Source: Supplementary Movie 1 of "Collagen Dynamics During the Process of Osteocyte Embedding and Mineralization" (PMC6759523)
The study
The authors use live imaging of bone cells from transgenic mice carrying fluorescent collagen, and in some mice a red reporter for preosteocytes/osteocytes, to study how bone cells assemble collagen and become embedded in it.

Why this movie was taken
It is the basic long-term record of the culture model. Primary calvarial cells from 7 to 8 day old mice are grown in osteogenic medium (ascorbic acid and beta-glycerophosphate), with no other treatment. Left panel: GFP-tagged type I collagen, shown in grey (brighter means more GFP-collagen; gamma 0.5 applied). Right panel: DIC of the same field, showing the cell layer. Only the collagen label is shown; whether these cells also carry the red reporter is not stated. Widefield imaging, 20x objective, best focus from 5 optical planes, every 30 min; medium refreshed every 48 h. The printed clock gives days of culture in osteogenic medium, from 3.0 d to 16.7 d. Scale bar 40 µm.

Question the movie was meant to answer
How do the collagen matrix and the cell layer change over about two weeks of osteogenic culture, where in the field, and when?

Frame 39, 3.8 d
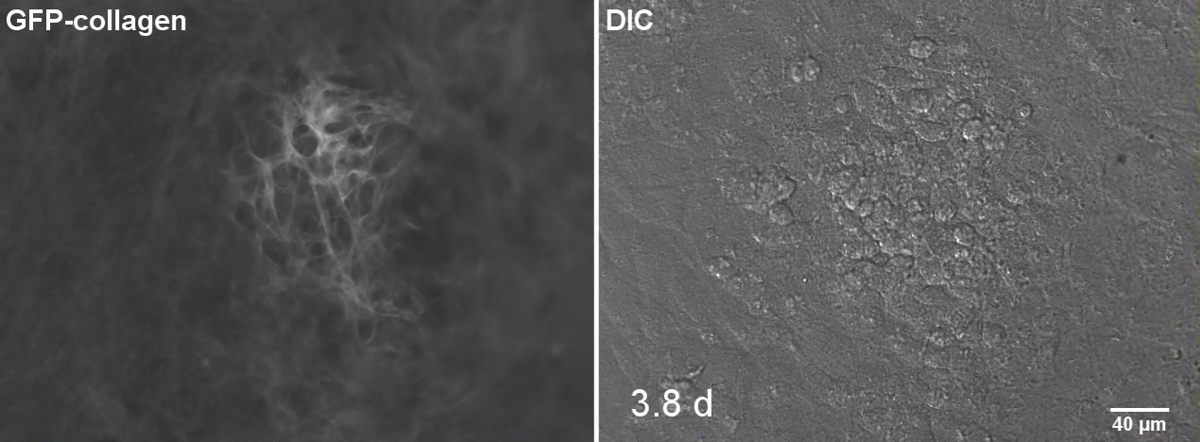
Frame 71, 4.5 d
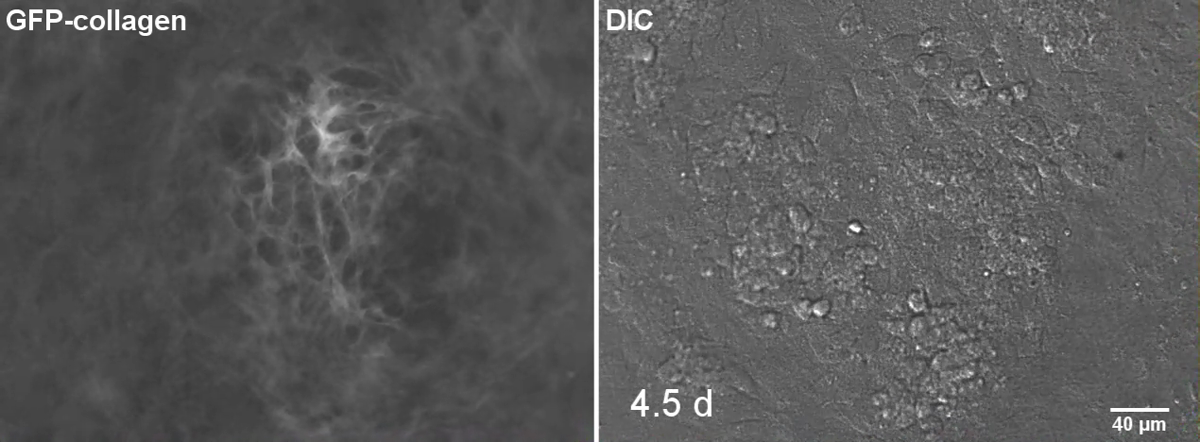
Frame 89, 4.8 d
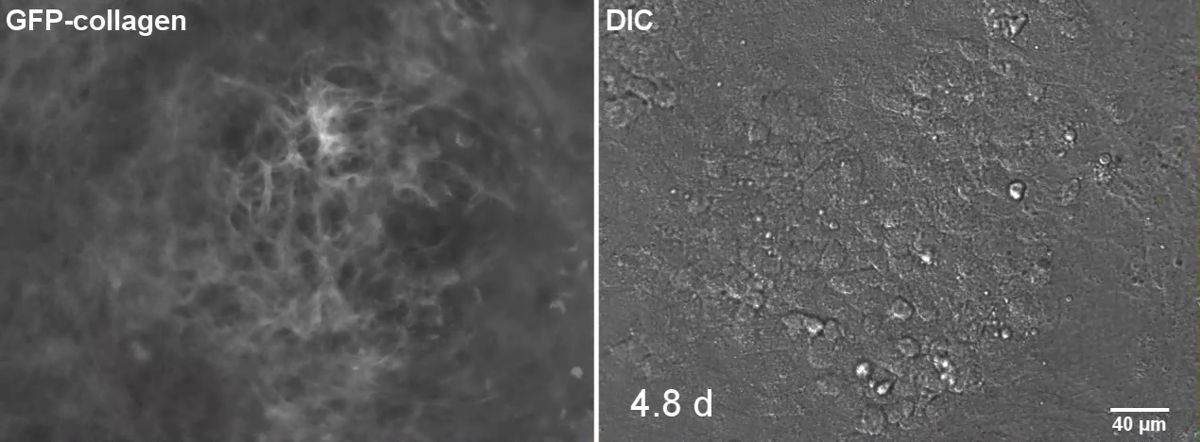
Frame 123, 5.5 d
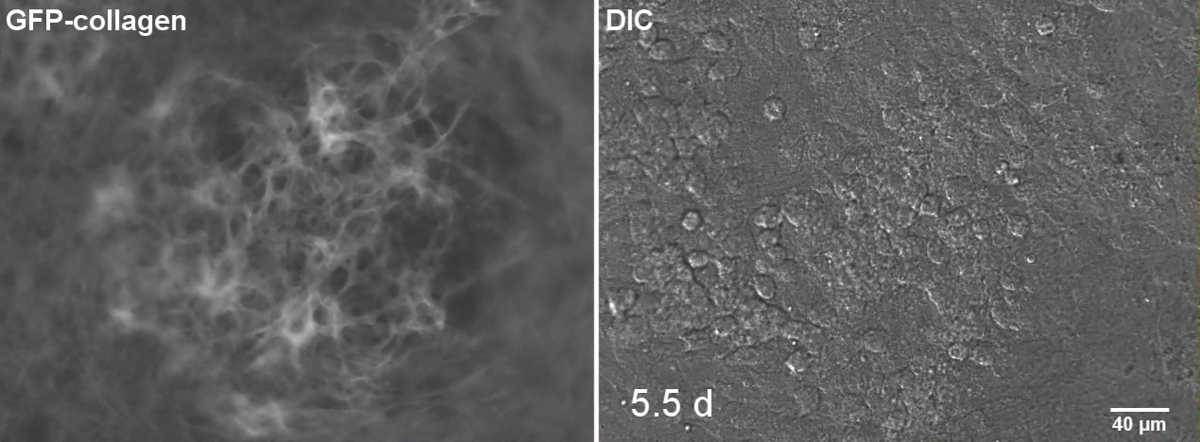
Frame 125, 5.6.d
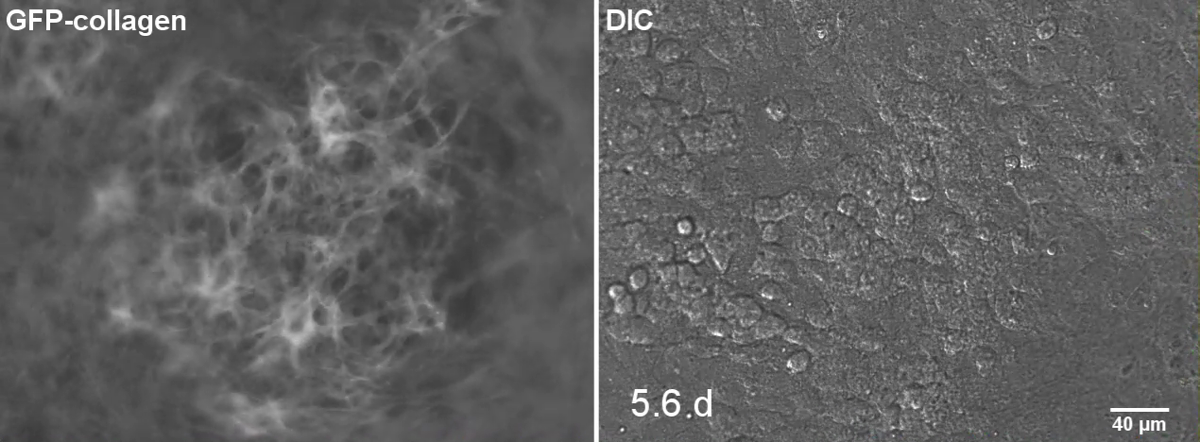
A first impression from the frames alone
Transient cell clumps appear close to where new collagen foci form about half a day to a day later. Seen: clumps stand out at 4.5-4.6 d on the newer flank and beyond the cable's lower end, where GFP-collagen is diffuse or weak. They largely clear by 4.8 d. Star-shaped foci and the thick lower rim then organise in nearby territory by 5.0-5.5 d. Note 4 compared the foci with the 5.1 d crowd and could not tell which came first; the earlier clumps suggest cell aggregation may come first. Inference: clumps may be condensation sites that secrete and gather collagen, or leave cells behind that do so. Registration is approximate at contact-sheet resolution, and both could favour the expanding nodule edge by chance.

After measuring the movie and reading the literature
Bone cells crowd before collagen organises nearby
In two fields, probably from one culture run, new ground at the edge of a bone nodule that was crowded with cells tended to hold an organised collagen network about half a day or more later, but the crowds did not mark where single bright collagen stars formed.

What would settle the cause could not be run: no clump cell was tracked or labelled, and there is no independent culture from day 3. The claim is therefore about order and place only.

Between 4.2 and 4.7 d, rounded cells pile into patches on the left flank of the nodule and below the long collagen cable, where GFP-collagen is faint. By 5.0-5.5 d a bright fibre network occupies much of that ground. The first reader saw this correctly.

Crowding leads collagen on new ground, modestly. Outside the old mesh, DIC crowding at 4.4-4.5 d predicts later collagen territory better than organised GFP does (AUC 0.82 against 0.70), yet this is the only one of 6 Movie 1 windows whose interval excludes zero. Movie 9 shows the lead in 4 of 7. Distance strata agree at those times but not at 4.0 d in Movie 1. With the old mesh kept in, collagen is the better predictor in 6 of 6 Movie 1 windows. Shifting the crowd map outward fits better than leaving it in place. Both fields show GFP jumps at the same frames, so they are probably one run.

Single foci are not marked. Over three movies 21 of 36 strong new foci lay on earlier DIC above the nodule median, where chance gives 18. The same nodule mask does find a same-time link between crowd and GFP (0.58, 0.51), although cells that moved in between could hide a real seed.

Two events complicate the reading. The clearing at 4.8 d is a one-step loss of DIC contrast with a field-wide GFP drop, next to a refocus, and is probably the medium change; crowds are back by 5.1-5.5 d. At about 4.5 d GFP rises mostly over the crowds in 2 of 2 fields (rho 0.68, 0.77), and goes with later organised collagen at 0.61 in Movie 9 but 0.26 in Movie 1. That this is collagen in or on crowd cells is inference; its trigger is shared across fields and unknown.

The paper already says nodules begin as condensations of rounded, multilayered cells with brighter collagen, and grow by further condensation; it ties GFP spikes to medium changes. PMC9664540 links dense, mobile cuboidal osteoblasts to matrix growth. What is left is a rough half-day lead on a nodule's flank and a negative for single foci. A nuclear or membrane label with confocal depth, in independent cultures, would test whether clump cells stay and secrete.

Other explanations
1. A shared expanding edge with no order between cells and collagen (about 22%). For: within-nodule correlation 0.06-0.15 (Movie 1), 0.14-0.32 (Movie 9), 0.16-0.22 (Movie 5); foci 21 of 36 against 18 by chance; zero shift is not the best in Movie 1 (0.26 v 0.33) or Movie 9 (0.37 v 0.46). Against: distance strata and rotation control.

2. Detection artefact (about 13%): crowded cells show at once in DIC, while thin or out-of-plane collagen escapes the ridge filter. For: mesh sharpness jumps 4.86 to 6.10 at Movie 3 frame 36, just before the background drop at frame 38, so apparent onset at 4.8-5.0 d is exaggerated. Excluding the old mesh by its GFP also favours DIC. Against: the 4.5 d step leaves mesh sharpness nearly unchanged (4.98 to 5.14), and in Movie 9 DIC leads even without exclusion at frames 25-37 and 61-71.

3. Each clump seeds one focus (about 3%). Against: a check. The same mask finds a same-time DIC-GFP link (0.58, 0.51), but that control does not cover cell movement between clump and focus, so a moved seed is not excluded.

4. Collagen first, attracting cells (about 2%): disfavoured on the Movie 9 flank, open near the old mesh in Movie 1.

The GFP steps are shared by two fields at frames 40, 72, 88 and 125: culture- or instrument-wide, cause not resolved. tdTomato does not rise with GFP at 72 and 125; it begins to rise at 40.

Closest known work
Nearest: PMC6759523 (the source, opened) - same condensation with collagen and growth by further condensation, described without a lead time or spatial test.
PMC9664540 (opened, passages): calvarial nodules by two-photon; areas of high bone formation densely populated with mobile cuboidal osteoblasts that later flatten. Same: dense rounded cells mark active matrix growth. Differs: first imaged around day 7, no half-hourly order.
PMC9852429 (opened, passages): iPSCs aggregate before a nodule, and it cites bone-like nodules arising from condensation. Differs: ready-made collagen gel, no collagen reporter.
PMC9850442 (opened; only an imaging-method passage returned): no bearing shown.
PMC3792918: abstract opening only, not opened.
Left as new: a rough half-day lead at the flank of an existing nodule (2 fields) and a negative at single foci (3 movies).

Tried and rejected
Could not be run: tracking or labelling clump cells, an independent culture from day 3, and confocal depth. These are what cause and mechanism need.

Came out against: one clump to one focus (21 of 36 foci above median). Order with the old mesh kept in: fails in Movie 1 (6 of 6 windows favour collagen), holds in Movie 9 for the first four windows, two of which have an interval touching 0.00. Shift test: zero not best in Movie 1 or Movie 9. Clearing at 4.8 d as a biological stage: confounded by a one-step field-wide change. 4.5 d GFP step as a simple focus change: not supported. tdTomato as predictor of later collagen: weak (0.13-0.29).

Limits: DIC texture stands in for crowding; panel registration was not measured; frames are reduced, gamma-adjusted and compressed; the windows are serially dependent and no correction was made for testing many.

